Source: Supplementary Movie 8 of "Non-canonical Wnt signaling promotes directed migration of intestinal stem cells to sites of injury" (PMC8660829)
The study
The authors image live, whole-mount intestines dissected from adult female Drosophila to study how intestinal stem cells (ISCs) behave when the gut epithelium is undamaged and when it is damaged, either by feeding the flies bacteria or by laser ablation.

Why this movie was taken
It is the infected sample of a set looking at the actin cytoskeleton of ISCs; companion movies show a mock-fed gut and an infected gut treated with an actin drug. The fly was fed Ecc15 (Erwinia carotovora carotovora 15, a bacterium that damages enterocytes) for 16 h, then the gut was dissected, treated with 0.1% DMSO (drug vehicle only) for 30 min and imaged ex vivo in the posterior midgut by spinning disk confocal microscopy. ISCs express LifeAct-GFP (green, labels filamentous actin) and mCherry-NLS (red, nuclei); other cell types are not labelled. Single panel, one frame every 10 min, clock in hours:minutes:seconds, from 0 to 2 h 30 min. Field 63 x 63 µm; no scale bar.

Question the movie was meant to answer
What do the actin cytoskeleton, shape and position of ISCs do over time in a gut from an infected fly?

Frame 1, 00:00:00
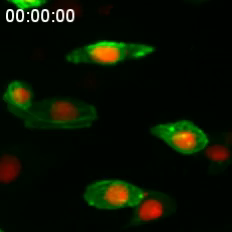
The posterior midgut is a single-layered epithelium of large absorptive enterocytes and scattered enteroendocrine cells, all unlabelled here, so the dark expanses between labelled cells are probably mostly enterocytes. Small ISCs sit basally among them, near the basement membrane and visceral muscle. In a healthy gut they divide occasionally to replace lost cells; when Ecc15 damages enterocytes, stress and cytokine signals are known to drive them into rapid division. The experiment asks whether these cells also remodel their actin, change shape and move. The DMSO-only treatment leaves actin assembly available to do so.

After 16 h of infection, several ISCs are already polarised rather than compact. The uppermost is a spindle about 24 µm long, with LifeAct concentrated along one side of its cortex and in one tapering end, where F-actin may support a protrusion. Another ISC narrows to a point away from its neighbour and carries a bright actin punctum, while the lowest is oval, with cortical filaments and small foci at its ends. Some labelled nuclei lie beside ISCs in cells with little LifeAct, perhaps recent daughters losing ISC driver activity while the reporter persists. The broad, faint cell with long actin bundles may also be differentiating. One frame cannot show whether any cell is moving.

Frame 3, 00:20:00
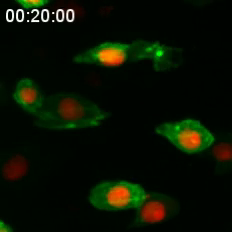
The uppermost ISC is actively pushing out a protrusion, with its body lagging behind. After allowing for a shared tissue drift of 1–2 µm, its front advances about 6 µm in 20 minutes, while its nucleus and rear barely shift relative to neighbours. The tapered tip first lengthens, then spreads into a thin, lamellipodium-like sheet about 8 µm wide. Its LifeAct gathers into a bright focus where the sheet begins, and the actin along the cell body dims. Actin polymerisation probably drives the spreading membrane, and the focus may mark a contractile or adhesive site. The cell could be starting to migrate or only probing between enterocytes; body movement would distinguish these.

The broad, faint cell also sharpens one end into small points, with brighter actin patches there and along its edge, so differentiating or not, it remains protrusive. The other ISCs mostly keep their shape and neighbours, showing that cells in the same infected tissue are not protruding in unison.

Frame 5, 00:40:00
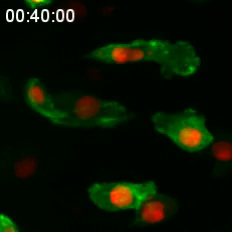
The uppermost ISC is now translocating, which argues against mere probing. Its actin-rimmed front first rounds out and advances about 3 µm in ten minutes; then the nucleus and tapered rear catch up, each ending about 4 µm further along, while a faint nucleus just below it barely shifts. This front-then-body sequence resembles mesenchymal migration: actin assembly extends the sheet, and actomyosin probably pulls the body after it. The earlier actin focus hardly moves as the front passes it, then fades, as a transient adhesion might. The nucleus narrows and extends a dimmer forward lobe, probably squeezed between cells, although an overlapping nucleus is possible.

Protrusion is now widespread. The pointed ISC broadens its tip and raises a second lobe, and the lowest pushes an actin-rich lobe past its neighbour, both with nuclei nearly stationary. The small ISC stretches into a crescent along the broad cell, which also advances, though nearby tissue shifts 2–3 µm the same way, accounting for much of that movement.

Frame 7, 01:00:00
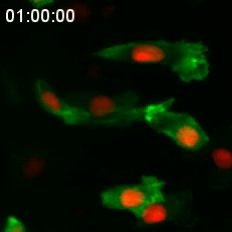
The uppermost ISC is now bringing its body up behind its front, the next phase of the mesenchymal-like cycle. Its nucleus moves about 5–6 µm in 20 minutes while the front gains only about 2 µm; the rear stays put at first, then follows. The faint nucleus below stays nearly fixed, so this is real migration. The bilobed nuclear signal resolves into one oval, favouring a deformed nucleus passing a constriction, though a brighter patch leaves overlap possible. Meanwhile the sheet becomes ragged and its actin focus shifts inward from the rim, perhaps through ruffling or contraction.

The pointed ISC concentrates LifeAct in its tip, extends it nearly 5 µm toward the broad cell against the drift, and sends out a spike at an angle, its nucleus nearly still. By 0:50 this has almost closed a gap of about 4 µm to the broad cell's tapered end; projected overlap does not prove adhesion. The actin brightens in the same ten-minute step, so whether contact triggered it cannot be told. The lowest ISC's lobe also branches. Its LifeAct-poor neighbour, rounded until 0:50, spreads a thin, ruffled sheet about 5 µm beyond its old edge, so weak labelling does not mean an inert cell.

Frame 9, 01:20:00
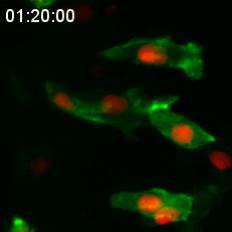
Migration has passed to the lowest ISC, while the uppermost stalls. The lowest ISC withdraws its upward lobe and broadens the sideways one into an actin-edged sheet, as if competing protrusions have resolved into one leading edge. Its front gains about 8 µm, its nucleus 5 µm and its rear 2–3 µm, exceeding the roughly 1.5 µm local drift, so the body is being pulled forward. LifeAct now overlaps the adjacent nucleus, suggesting the ISC slides over or under that neighbour. The LifeAct-poor neighbour moves the same way: its faint sheet reaches about 5 µm further and its nucleus advances about 3 µm, so the two cells may be crawling together.

The uppermost ISC extends another 2 µm, then retracts its front more than 3 µm; its nucleus barely moves beyond drift. Weakened adhesion or contraction could explain this collapse, so its migration is intermittent.

The pointed ISC briefly pushes a lobe from its opposite end, about 5 µm in ten minutes, then withdraws most of it to an actin-rich point. Bright actin persists at the first tip, perhaps anchoring it, so this cell probes at both ends without committing. The broad cell also sprouts a new spike.

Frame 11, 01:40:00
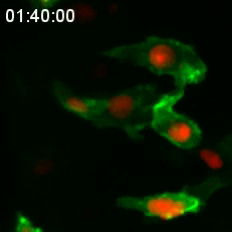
The pointed ISC has now committed to one end, and the two uppermost ISCs have reached each other. Its secondary tip retracts about 4 µm to a smooth, rounded end, while the LifeAct-rich first tip lengthens. Its nucleus shifts about 1.5 µm that way after correcting for drift, so the persistent actin probably marks a winning front, perhaps an anchor. The uppermost ISC throws out a ragged, actin-rich protrusion about 5 µm long, loses most of it within ten minutes, then turns a lobe toward that tip. A thin LifeAct link now spans the gap, but whether it is adhesion or overlap is unresolved. The uppermost nucleus rounds and moves only about 2 µm beyond drift.

The lowest ISC narrows and brings its nucleus forward about 2 µm relative to the tissue, behind a front that advances, then holds. Its LifeAct-poor neighbour draws its broad sheet into a faint arm reaching toward the other LifeAct-poor cell, behind the pointed ISC. That cell's nucleus elongates and moves about 2.5 µm against the drift, so strong actin signal is not required for displacement, although neighbours could be moving it. The crescent ISC's nucleus also gains on the broad cell's.

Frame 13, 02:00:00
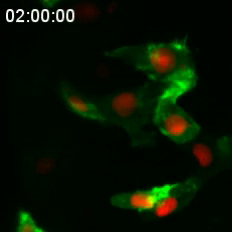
The two uppermost ISCs are drawing together. Their thin LifeAct link thickens within ten minutes into a continuous actin-rich band, and their nuclei close from about 21 to 18 µm apart, a change that shared drift cannot explain. The uppermost ISC pulls in its outer edge while its tail stays stretched. The pointed ISC advances its nucleus and rounded rear toward the band. A persistent link with both bodies following favours adhesion plus actomyosin pulling over chance overlap, though no junction marker proves it. The uppermost cell still raises a fine spike on its far side.

The LifeAct-poor nucleus behind the pointed ISC moves about 2–3 µm the same way, then stops and bends, perhaps dragged; a faint sheet ahead of it at 1:50 may instead be its own leading edge.

The lowest ISC reverses. It withdraws its actin-rimmed lobe by about 6 µm and gathers LifeAct between two nuclei that now separate, mainly because its own nucleus appears to move back about 4 µm. They overlapped before, so this looks like cells sliding apart rather than division, but I cannot be sure which nucleus is which. Its LifeAct-poor neighbour also draws in its long arm. The broad cell replaces its spikes with a dim lobe.

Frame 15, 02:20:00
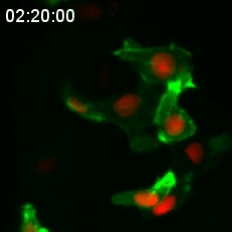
The two uppermost ISCs continue to draw together, and their shared actin condenses. The long LifeAct band shortens into a compact, very bright patch where the cells meet, with a short spike beside it, while their nuclei close from about 18 to 16.5 µm apart. Most of that is the uppermost nucleus moving toward the patch; distant faint nuclei barely shift. This suits actomyosin contraction across an adhesive contact, though neither myosin nor a junction is labelled.

The uppermost cell's dim tail shortens by about 2 µm while acquiring LifeAct-rich cables and new spikes, so its former rear is protrusive again. The pointed ISC gains an actin focus at its rear corner, perhaps a second contractile or anchoring site. The LifeAct-poor nucleus behind it moves another 2 µm and becomes compact.

The lowest ISC rebuilds its gathered actin into a rod that swings upward and thickens into a blunt, bright protrusion. Its nucleus slips back slightly more by 2:10, then advances about 2 µm, bringing the adjacent nuclei from about 6.5 to 5 µm apart and further weakening any case for division.

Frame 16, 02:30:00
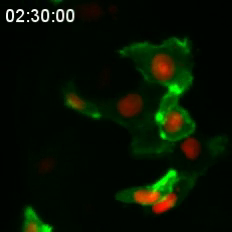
The two uppermost ISCs keep drawing together, now with the pointed cell doing more of the moving. Their nuclei close from about 16.5 to 15 µm apart, while distant faint nuclei shift little. Their shared LifeAct patch shrinks but stays bright, consistent with a persistent adhesive, contractile contact. A second strong actin focus appears on the pointed ISC's flank, bordering the broad cell, perhaps a new attachment or contraction site. The LifeAct-poor nucleus behind rounds further and follows by about 1.5 µm.

The uppermost ISC loses the spike beside the contact and its long cable, and its tail shortens by nearly 2 µm, while an actin-rich ruffle rises at the far edge. It therefore remodels its free edges while holding the contact. The broad cell's dim lobe widens into a sheet, and the lowest ISC slims its blunt protrusion back into a rod, its adjacent nuclei staying together.

No clear division has appeared in 2.5 hours; these ISCs instead protrude, retract and intermittently migrate.

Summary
In the fly midgut, ISCs sit basally among enterocytes and are known to divide to replace damaged ones. Here, after 16 h of Ecc15 infection, they also behave as motile cells, as midgut progenitors do after detergent damage (PMC9578704). At 0:00 several are already polarised. By 0:20 the uppermost ISC spreads a LifeAct-rimmed, lamellipodium-like sheet, and from 0:30 to 1:00 its nucleus and rear follow. This mesenchymal-like cycle probably couples actin polymerisation at the front to actomyosin pulling behind. The lowest ISC resolves two lobes into one and lunges from 1:00 to 1:20, then draws back after 1:40; its LifeAct-poor neighbour spreads a faint sheet from 1:00 and later withdraws it. The pointed ISC probes at both ends, then commits by 1:40 to the end with persistent actin. A LifeAct link between the two upper cells thickens by 2:00 and condenses by 2:20 to 2:30, and their nuclei end about 15 µm apart, from about 32 µm at the start. Free edges keep remodelling. No clear division appears, so movement here does not accompany mitosis.

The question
The movie answers the descriptive question clearly for this field. ISCs form sheets, lobes and spikes, and LifeAct moves from cortex and tips to fronts, contacts and bright foci (compare 0:00, 0:40, 1:20 and 2:30). Position changes too: by 2:30 the uppermost nucleus has moved about 11 µm relative to the faint nucleus below it, with the clearest translocation from 0:30 to 1:00. Motility is intermittent, reversible and varies between cells; uneven tissue drift makes the lowest ISC's net migration less certain. In the mock-fed companion, two ISCs form no comparable sheets and their nuclei shift less than 3 µm in 2.5 hours, so motility goes with infection, though one gut of each cannot prove cause. Whether actin is required needs the drug-treated companion.

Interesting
1. Labelled cells converge. The broad and pointed cells' nuclei close from about 33 to 13 µm. Two faint reference nuclei close only from about 33 to 29 µm, but along the same direction that is about a quarter shortening, so compaction could supply nearly half and active movement the rest. ISCs may attract or adhere to lineage relatives; after Ecc15, progenitor pairs are known to form extended contacts (PMC5510897). Convergence is certain, its cause is not. Test with E-cadherin and myosin reporters, laser cutting of the contact, and many fields.

2. A LifeAct-poor cell follows the pointed ISC. Its nucleus travels about 9 µm from 0:40 to 2:30, against the drift. It could be a dragged daughter or a cell moving itself; the faint sheet ahead of it at 1:50 and its LifeAct-poor neighbour's own sheet make active crawling plausible. Movement is likely real; mechanism is open. Test with lineage and enteroblast markers, and by ablating the leading ISC.

3. The uppermost nucleus looks bilobed at 0:40, then rounds up. It may squeeze between enterocytes, which could limit migration speed, but overlapping nuclei remain possible. Confidence is low to moderate. Test with nuclear-envelope and enterocyte-membrane markers in 3D, and altered lamin levels.

